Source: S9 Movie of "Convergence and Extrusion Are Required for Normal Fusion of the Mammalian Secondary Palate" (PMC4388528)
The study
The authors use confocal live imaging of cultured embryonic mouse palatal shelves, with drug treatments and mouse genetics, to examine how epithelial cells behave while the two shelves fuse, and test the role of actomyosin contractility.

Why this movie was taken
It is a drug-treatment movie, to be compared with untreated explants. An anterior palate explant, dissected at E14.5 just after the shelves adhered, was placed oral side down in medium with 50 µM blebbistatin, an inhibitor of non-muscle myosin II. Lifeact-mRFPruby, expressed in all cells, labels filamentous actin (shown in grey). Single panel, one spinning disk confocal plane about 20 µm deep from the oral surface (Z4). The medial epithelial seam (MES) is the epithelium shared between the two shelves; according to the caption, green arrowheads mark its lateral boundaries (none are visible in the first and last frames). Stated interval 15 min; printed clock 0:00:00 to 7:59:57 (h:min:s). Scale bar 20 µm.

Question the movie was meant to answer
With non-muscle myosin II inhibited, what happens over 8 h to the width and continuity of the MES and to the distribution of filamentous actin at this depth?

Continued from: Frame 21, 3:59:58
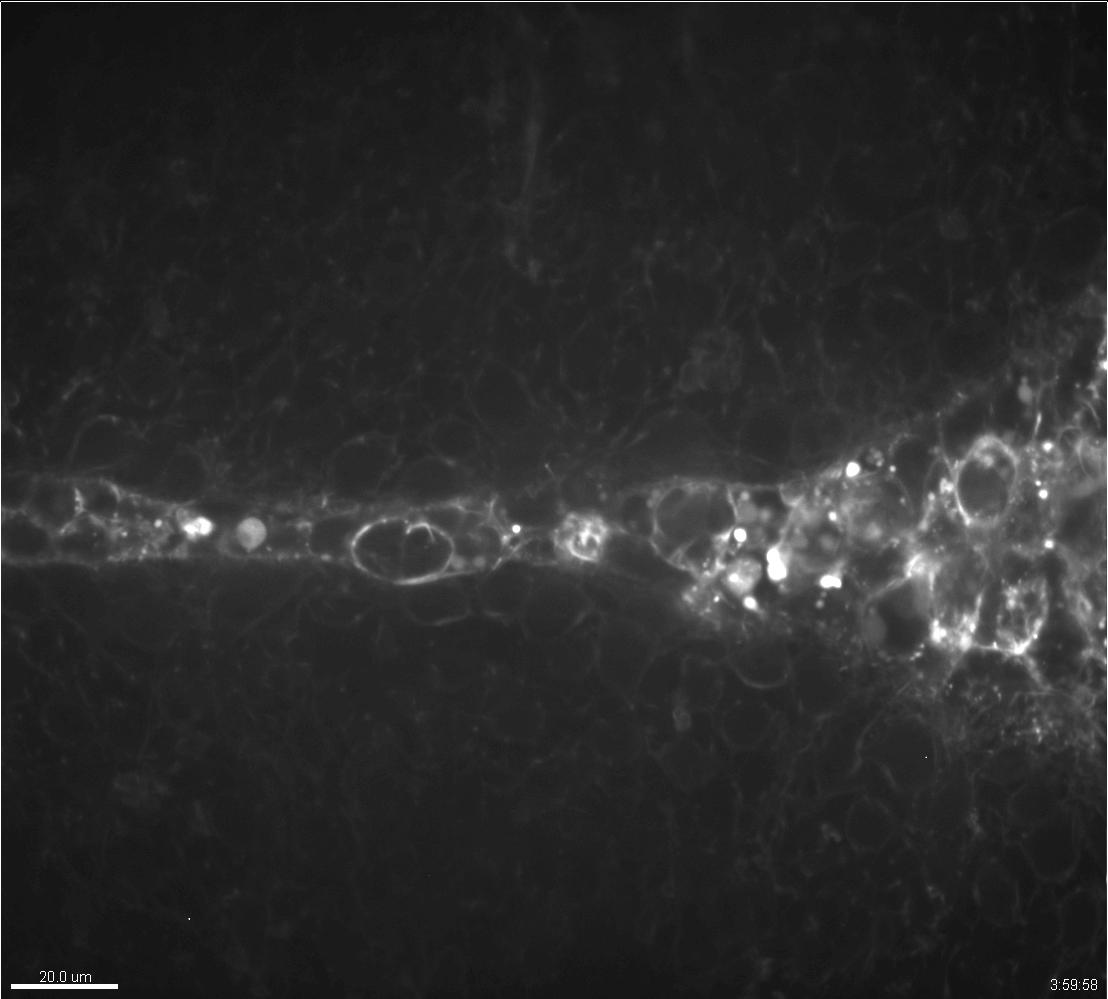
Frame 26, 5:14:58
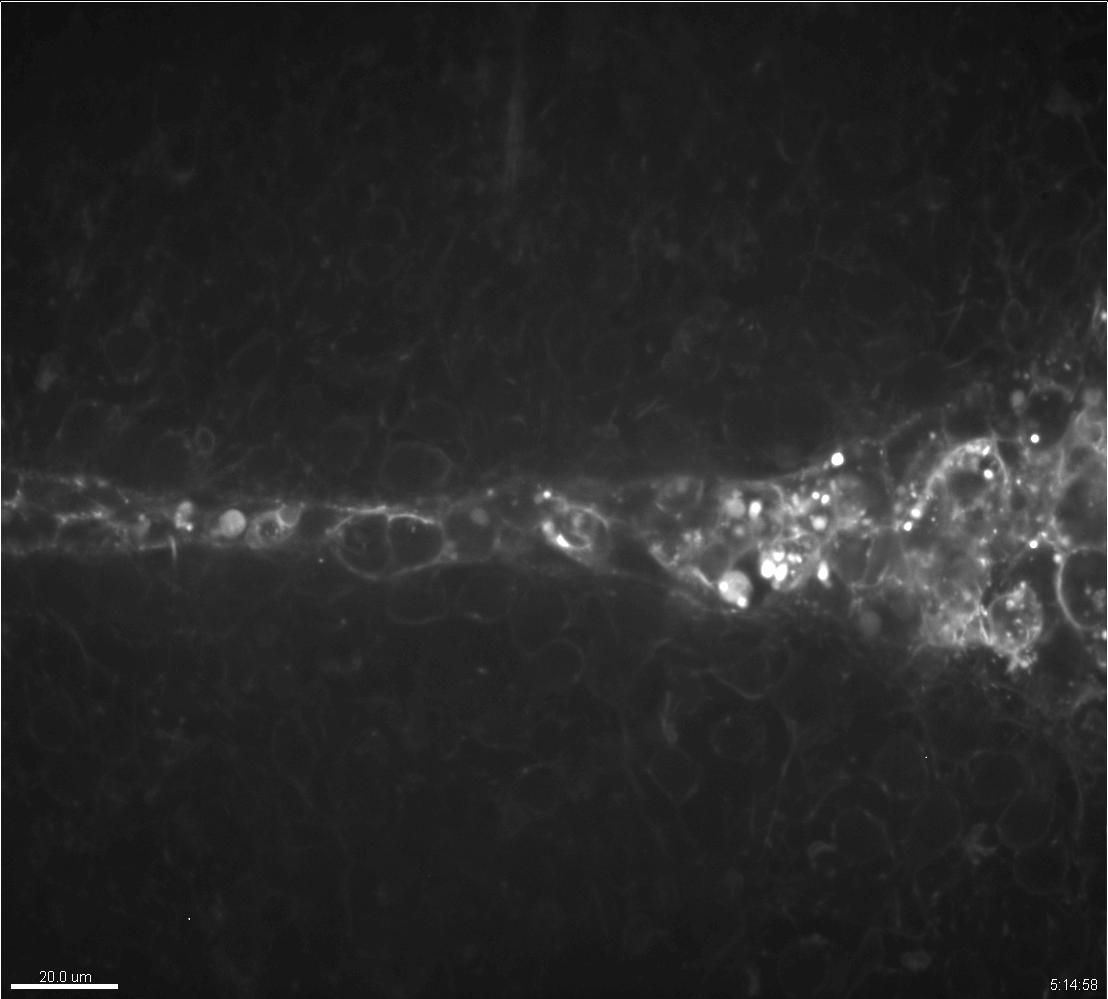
The seam keeps thinning slowly under myosin II inhibition but does not break. Its far narrow end goes from about 15–16 to 13–14 µm and its slimmest part beside the oval ring is about 9–11 µm, still without mesenchyme crossing. Such small changes could reflect cell loss or residual contractility.

In the oval ring, the faint border strengthens until it clearly separates two compartments by 4:29:58. Two cells pressed together fit this, either neighbours or the daughters of a division; blebbistatin normally blocks cytokinesis, so two neighbours or an earlier division are likelier than a cell cleaving now, and a focus shift could have brought their border into view.

The compact body at the neck opens into a ring about 12 µm long with a bright crescent, perhaps a dying cell inside a neighbour. Beside it, a large cell outline gives way to bright bodies by 4:44:58. In the broad part, the thick-cortexed cell loses its closed outline, leaving a punctate arc, and a smooth outline that sharpens at 4:44:58 dissolves into haze. Cortices assemble and break down quickly, while bright bodies are redistributed near the midline without a clear overall gain or loss in this plane.

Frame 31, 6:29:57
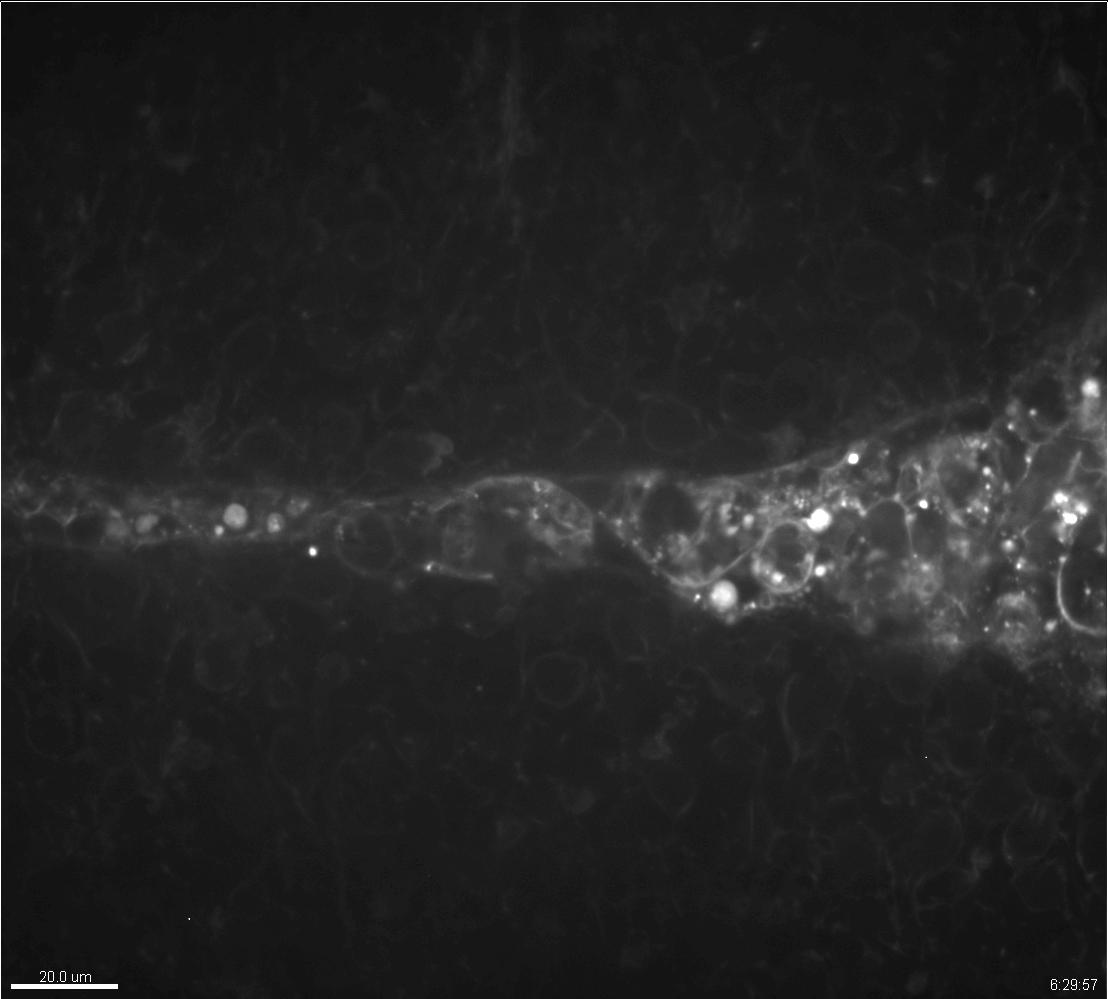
The seam stays continuous under myosin II inhibition and its slow thinning has nearly stalled. The far narrow end is still about 13 µm across and the broad part has not clearly narrowed, while the stretch beside the neck swells from roughly 14 to 19 µm.

That swelling follows cell remodelling. The oval ring loses its strong shared outer cortex by 5:44:58, but its dividing border remains as the wall of one faint, round compartment; the other compartment opens beside a new angular outline with a straight actin strand at its base. The paired cells therefore dim and relax rather than merge. The neighbouring ring with the crescent spreads into a hazy, dome-edged patch by 6:14:57, and the space beside it fills with diffuse Lifeact signal. Cells are probably swelling or relaxing where cortical tension is low, though cells may also be entering this plane.

Near the midline, actin rims form around bright bodies, first one ring, then another about 11 µm across that persists as the bright cluster thins. This fits neighbours engulfing debris, and bright bodies become modestly fewer in this plane. At the far edge of the broad part, one large cell keeps its smooth cortex throughout, so not every cortex turns over quickly.

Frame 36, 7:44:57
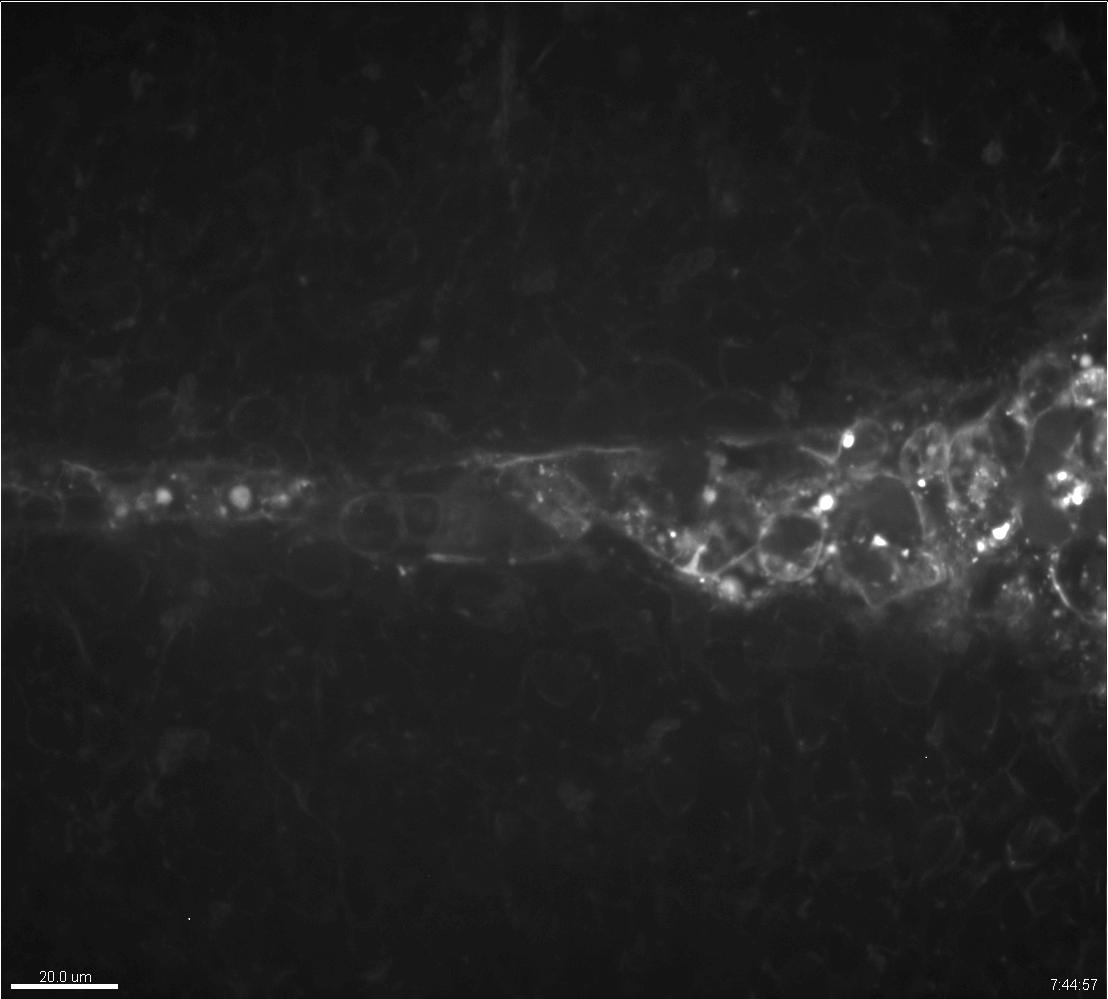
With myosin II inhibited, the seam reaches 7:44:57 without visibly breaking. The far narrow end remains about 11–13 µm wide, the stretch by the neck about 20 µm, and the broad part shows no clear narrowing. Continuity is least certain just before the neck, where faint actin surrounds two touching round compartments, about 11 and 7 µm across. The larger one can be followed back to the oval ring, and the smaller lies where its partner was, so they are probably the same paired seam cells with much less cortical actin, not mesenchymal cells that have moved in.

Near the midline, the 11–12 µm actin ring persists while its bright contents shrink, mostly by 7:14:57, to a dark interior with granules along its lower rim. This fits partial digestion of engulfed debris, though some contents may have left the plane. Beside it, a large cell outline gradually replaces hazy meshwork, with bright bodies gathering in its lower part, perhaps another engulfing cell.

By the neck, the domed flank flattens and a straight actin strand forms along it, while a second strand appears farther along by 7:14:57. Actin therefore still bundles at the seam edge, without matching narrowing.

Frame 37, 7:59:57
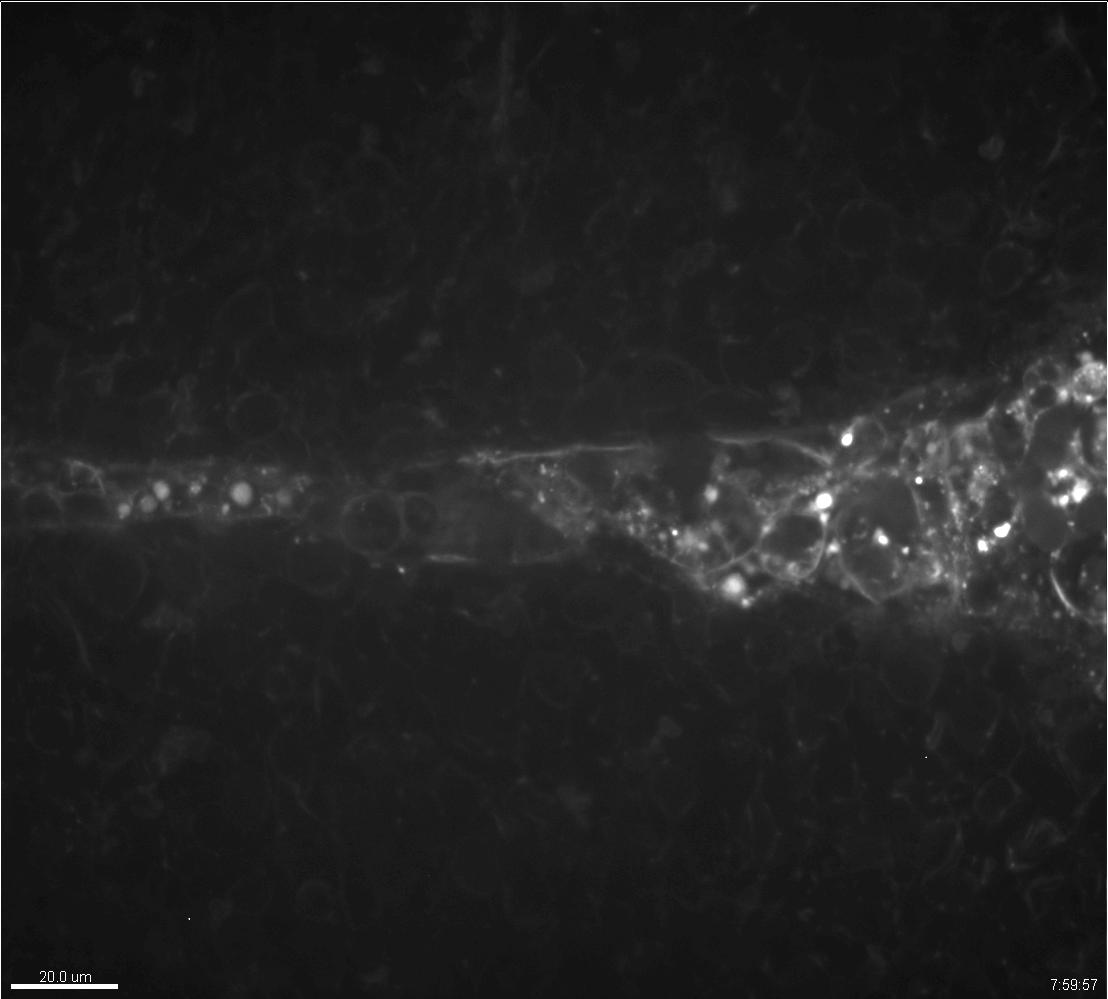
The seam ends the 8 h recording as an epithelium without a clear mesenchymal breach at this depth. Its far narrow end is still about 12–13 µm wide and the stretch by the neck about 20–21 µm, with little change over the last 15 minutes. Compared with the first frame, the narrow stretch is about a third of its starting width and the broad part roughly half, where the same tissue is followed. In this plane, therefore, thinning went far with the motor inhibited, and what did not happen is a break. A lasting, unbroken seam would fit a need for myosin II in breakage, but this movie alone cannot show that an untreated seam would have broken in the same time.

Actin still reorganises: along one flank of the broad part, separate short strands now form a nearly continuous curved strand about 23 µm long, while the forked patch on the opposite flank disperses. Crosslinking and polymerisation could do this without strong contraction.

The midline ring and its large neighbour persist, with granular material still in the ring's lower part. In the narrow stretch, one bright body gives way to several smaller ones, probably debris fragmenting or entering this plane, so clearance remains unfinished.

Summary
The medial epithelial seam (MES) must be removed so that mesenchyme can join the two palatal shelves, and here its cells attempt this with myosin II inhibited. At 0:00:00 the MES is a multilayered band, about 35–42 µm wide along its narrower stretch. Where the same tissue is followed, that stretch thins to about 27 µm by 0:29:60, 21 µm by 0:59:60 and 16–18 µm by 2:44:59, then to 9–14 µm from 5:14:58 onward, while the stretch near the neck later swells to about 20 µm. The broad part loses roughly half its width, mostly between 0:29:60 and 5:14:58. No clear mesenchymal breach forms by 7:59:57.

Actin keeps reorganising throughout. Cell outlines sharpen by 0:59:60, strands come and go over 15–60 minutes, some cell-sized rings last for hours, and curved strands line one seam edge at the end. Bright bodies, probably dying-cell debris, persist near the midline. Residual myosin activity, cell loss, intercalation driven by actin protrusion, or a slow change in depth could produce the narrowing.

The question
At this depth the MES narrows about threefold in its narrow stretch under blebbistatin, mostly by 2:44:59, but it does not clearly break. Continuity is least certain just before the neck at 7:44:57 and 7:59:57, where actin is faint, although one of the cells there can be followed back to the seam's oval actin ring. Filamentous actin shifts from hazy meshwork to cell outlines and strands (0:59:60, 2:44:59), then to a patchy mix of puncta, rings and edge strands (5:14:58, 7:59:57).

In the study's untreated explant at the same depth, the seam thins from about 60–70 to 28–31 µm, bright continuous actin lines both flanks, and a constriction opens into a gap between epithelial islands by about 6–6.5 h. The clearest differences here are therefore the missing break and the lack of sustained flank cables along the narrow stretch, not a failure to thin. This compares single explants that began at different widths. Width also depends on depth: in companion blebbistatin movies the narrower stretch ends about 50 µm wide at the oral surface and about 28 µm at 5 µm deep, so tissue rising through this plane could mimic some narrowing. Explant imaging of this kind reaches only the superficial, triangular part of the seam [PMC9188751], so deeper continuity is unknown. Later genetic work supports a role for the motor: epithelial loss of non-muscle myosin IIA leaves retained, dispersed seam epithelium [PMC9188751].

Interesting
Mesenchyme on the two sides moves apart by more than 20 µm between 2:44:59 and 7:59:57, even as the seam thins. It shows fine filaments early and many rounded outlines by 5:14:58. Blebbistatin may let mesenchymal cells relax and the explant spread or swell, so the seam is not simply being squeezed between approaching shelves. The movement is clear, but its cause is not; depth change, toxicity and the steady dimming of Lifeact could contribute. Z-stacks, washout and mesenchyme- versus epithelium-specific myosin II deletion would test this.

Actin rings enclose bright bodies near the midline, and one persists from about 6:14:57. Seam cells may engulf dying neighbours with little myosin activity. Confidence is low to moderate. Mosaic membrane labels, a caspase reporter and a lysosomal or acidification marker would distinguish engulfment from fragmentation.

Long actin strands line the MES edge near the neck at 7:59:57, where the seam has swollen rather than narrowed. They may be crosslinked bundles bearing little tension, or signs of residual contractility. The strands are clear, but their function is uncertain. Laser cutting with recoil measurement, together with phosphorylated myosin light chain and α-actinin staining, would separate these.

